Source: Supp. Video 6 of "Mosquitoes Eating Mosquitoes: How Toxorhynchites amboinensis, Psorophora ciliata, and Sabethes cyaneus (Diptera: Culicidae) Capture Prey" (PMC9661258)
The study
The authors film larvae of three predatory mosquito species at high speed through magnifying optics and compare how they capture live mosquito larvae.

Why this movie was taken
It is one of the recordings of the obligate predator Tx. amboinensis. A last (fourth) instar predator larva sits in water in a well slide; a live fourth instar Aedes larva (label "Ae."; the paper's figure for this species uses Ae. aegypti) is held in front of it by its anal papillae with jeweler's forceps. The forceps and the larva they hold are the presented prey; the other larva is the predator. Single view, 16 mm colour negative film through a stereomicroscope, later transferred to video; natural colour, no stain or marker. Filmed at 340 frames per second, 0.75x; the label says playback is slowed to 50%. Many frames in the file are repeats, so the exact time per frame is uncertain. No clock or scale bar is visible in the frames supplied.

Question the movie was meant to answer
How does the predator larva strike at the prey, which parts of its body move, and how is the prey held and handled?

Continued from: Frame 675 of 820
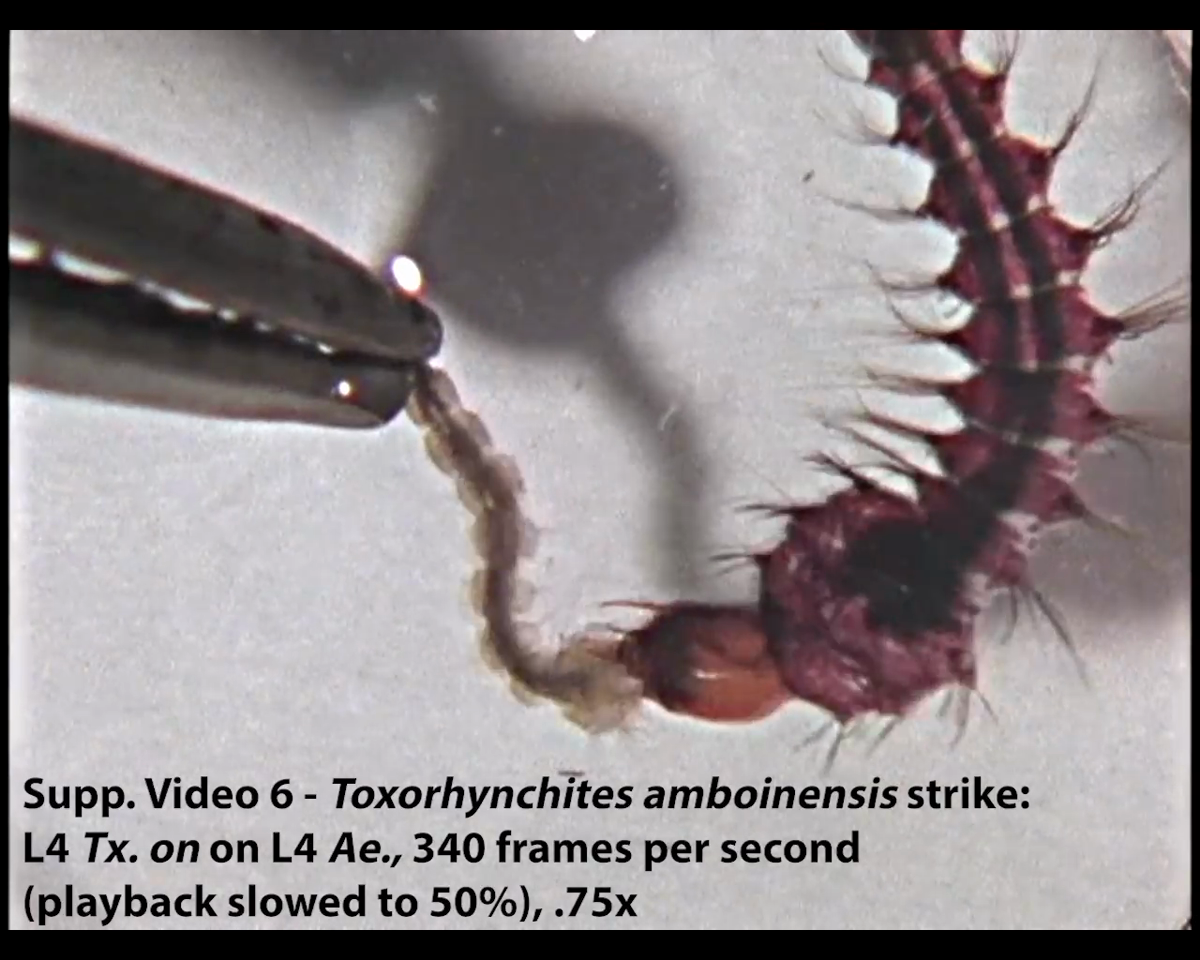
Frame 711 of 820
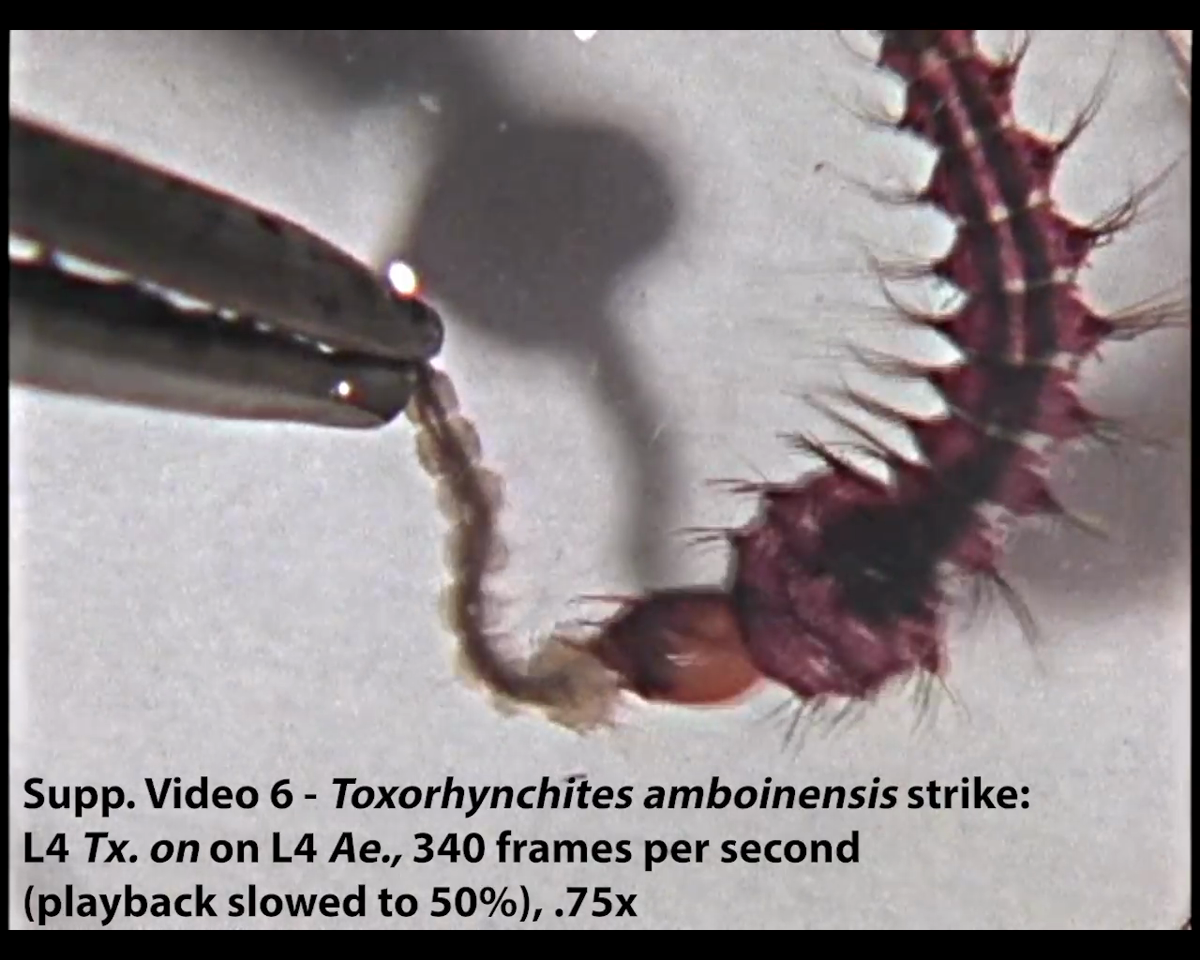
The predator keeps its grip as it turns around the tethered prey, now carrying the catch closer to the forceps. Its head and thorax travel together, while the farthest visible abdomen still swings slightly the other way and the segments between move little. This continues to fit trunk bending, though passive pivoting on the tether is not excluded. The neck stays short, so the head is carried by the thorax rather than launched again.

The *Aedes* abdomen bows farther out and its bend behind the thorax tightens, as expected if its ends are being brought together. That strengthens the earlier suggestion that tension is easing, and the bending could be entirely passive.

One palatal brush filament stays forward over the prey for the whole interval. The prey's thorax remains against the mouthparts without clear further intake, so the hidden mandibles probably maintain the hold. No bite or vigorous struggle is visible.

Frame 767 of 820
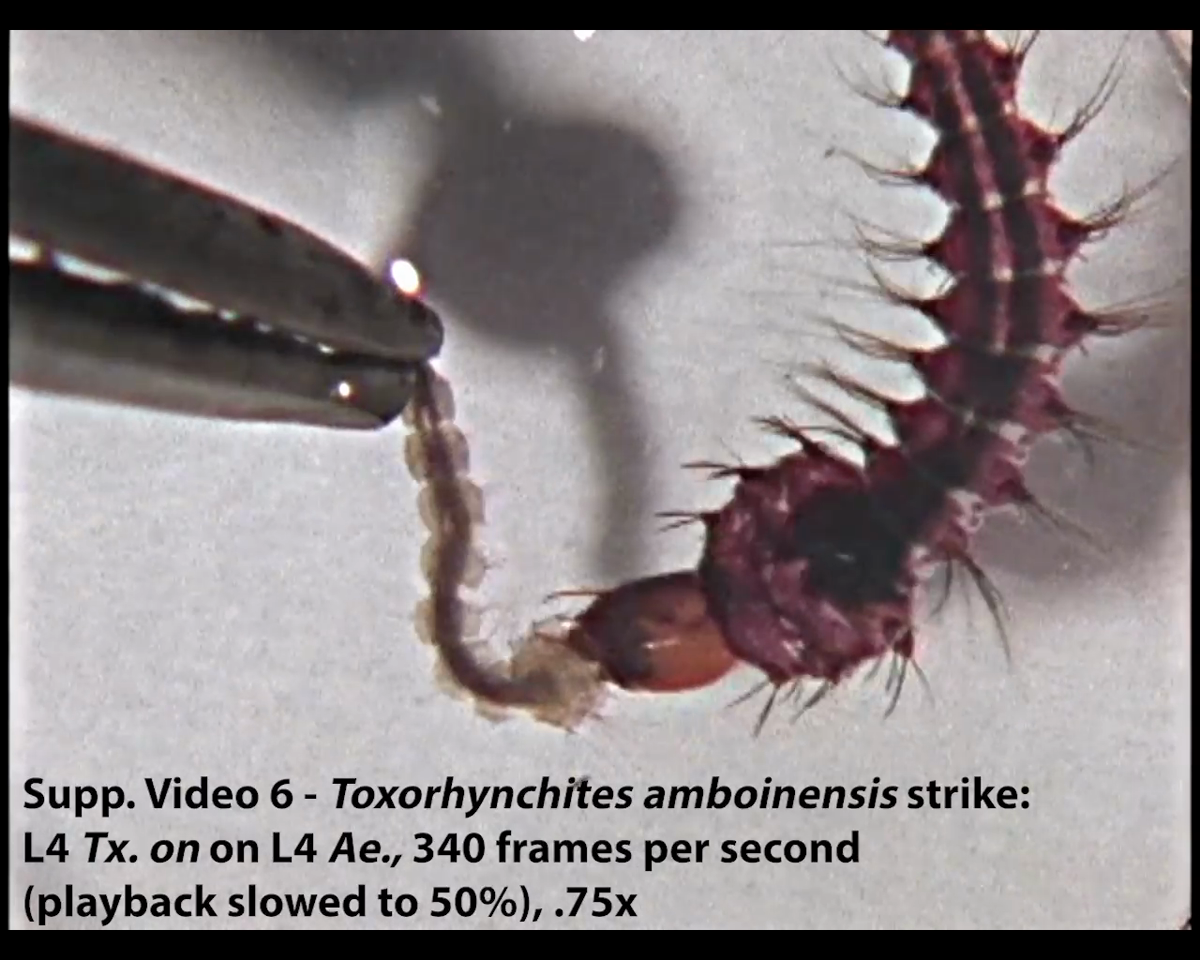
The predator still holds its catch and keeps swinging it slowly around the tether, without pulling harder or visibly feeding. Its head and thorax advance together in steps that grow smaller and end closer to the forceps. The abdomen has stopped counter-swinging: its farthest visible segments barely move sideways, while the segments nearer the thorax follow it toward the prey and the whole visible abdomen slides slightly tailward. More pale cuticle shows along the outer side of the bend between thorax and abdomen, which fits a flexing trunk, although a slight roll of the body could also expose it. A body drifting and pivoting on its catch would also fit.

The *Aedes* abdomen loses some of its S-curve and hangs more directly from its held end, turning toward the mouthparts in a J. This fits a slack body carried by its two fixed ends, with no vigorous struggle.

A palatal brush filament stays extended over the prey and the prey's thorax goes no deeper, suggesting a static hold, probably maintained by hidden mandibles.

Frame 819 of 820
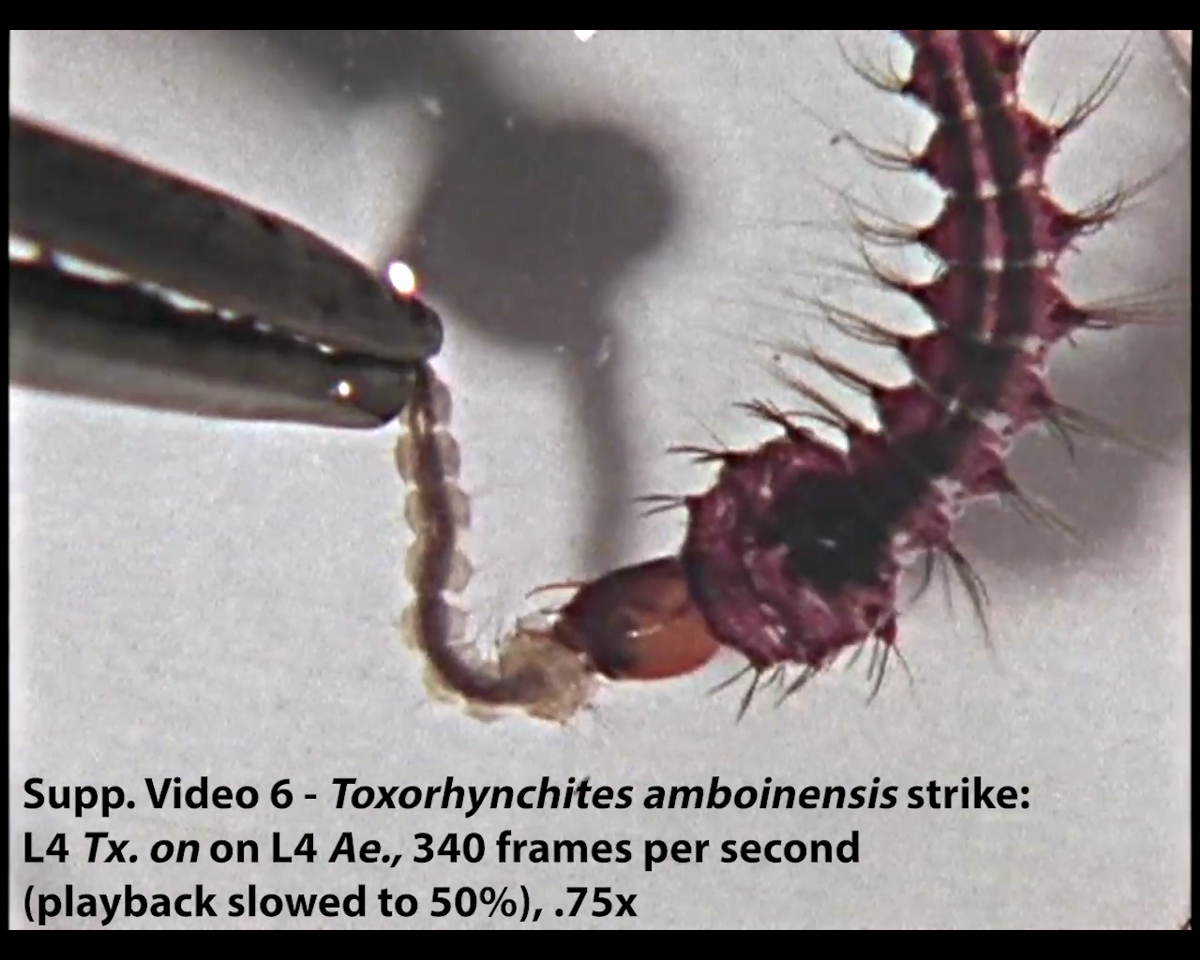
The movie ends with the predator keeping a secure hold on the prey, not visibly feeding. Its head and thorax continue their arc toward the forceps' side in ever smaller steps, lifting slightly as the visible abdomen slides tailward; its farthest segments hardly swing sideways any more. A small tailward pull from the unseen rear with some trunk bending would fit, but a drifting body pivoting on its catch is not excluded.

The mouthparts finish closer to the forceps, and the *Aedes* abdomen hangs in a clearer J with no vigorous movement of its own. The prey therefore seems slack, though whether it is injured cannot be seen. Palatal brush filaments remain extended over its thorax without a stroke, and the thorax goes no deeper.

Overall, the movie shows a fast neck-and-head strike with crowding of the front abdominal segments, brushes that open by contact, close on the prey and then stay over it, a backward haul, and a steady turning of the head on the neck that continues into slower whole-body handling. Hemolymph pressure and the hidden mandibles' bite remain inferences.

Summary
The *Toxorhynchites* larva captures prey with a fast head strike, then holds and handles it with its mouthparts, neck and trunk. The file holds about 49 different film images, each repeated and faded into the next; if none were dropped at 340 frames per second, the whole movie lasts only about 0.14 s. At frame 1 the prey lay against or beside the predator's thorax, ungripped. By about frame 90 the predator had slowly turned its head away. Around frames 95–123 the head swung back into the prey's head within two film images (about 6 ms on that assumption), the neck membrane widened, and the front abdominal segments crowded together by roughly a tenth. Filaments, probably the lateral palatal brushes, were open by contact and splayed around the prey by frame 139. By frame 213 the neck collar was almost hidden, the segments had spread again and the brushes had gathered. The head pressed forward until about frame 270, then the predator hauled the prey away from the forceps until about frame 520. Its head meanwhile turned steadily, by about 65° from frame 290 to the end, mostly on the neck. From about frame 547 it swung the catch around the tether while the brushes stayed extended. In other work, abdominal hemolymph pressure drives the head forward; here that remains an inference.

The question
The movie answers this largely, apart from the mandibles. The predator strikes by extending its neck and swinging its head sideways into the prey's head (frames 95–123), with a jerk of the thorax and crowding of the front abdomen. The neck widens one film image before an open brush can be seen, but blur hides the brushes in between, so their exact order is unresolved. Holding is clear: the prey's head is in the mouthparts by frame 213 and the grip lasts to frame 819. The brushes splay, gather and fold over the prey (frames 139–355), then stay arched over it; repeated regripping is not seen. Handling by the trunk is likely, but drift or pivoting on the tether could contribute. The movie does not resolve mandible action, a bite or swallowing.

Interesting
First, the predator turned its head away before striking (frames 1–90). This could be a wind-up that lengthens the swing, or a flinch from contact. A second recording of this species (Video S7) also begins with the head angled away from the prey before it swings back, but two strikes give only low to moderate confidence. Filming many strikes with and without prior touch, and measuring turn angle against strike speed, would separate these.

Second, the front abdominal segments crowded together as the neck widened (frames 89–123) and spread again as it shortened (by frame 255). This is the visible change expected if the abdomen squeezes hemolymph forward. Confidence is moderate for the shortening and low for the cause, because bending or tilt could look similar. Two-view filming with a hemolymph pressure probe would test it.

Third, the prey flexed before capture but did not thrash visibly afterwards. In Video S7 an *Aedes* larva held the same way but seized by the body, not the head, lashes its front end vigorously after capture, so forceps handling alone need not stop thrashing. Seizing the head may disable or restrain prey, but this movie may cover only about a tenth of a second after contact. Confidence is high for the absence of visible thrashing, low for the cause. Releasing prey at set times after head or body seizure, alongside forceps-only controls, would test recovery and reveal wounds.

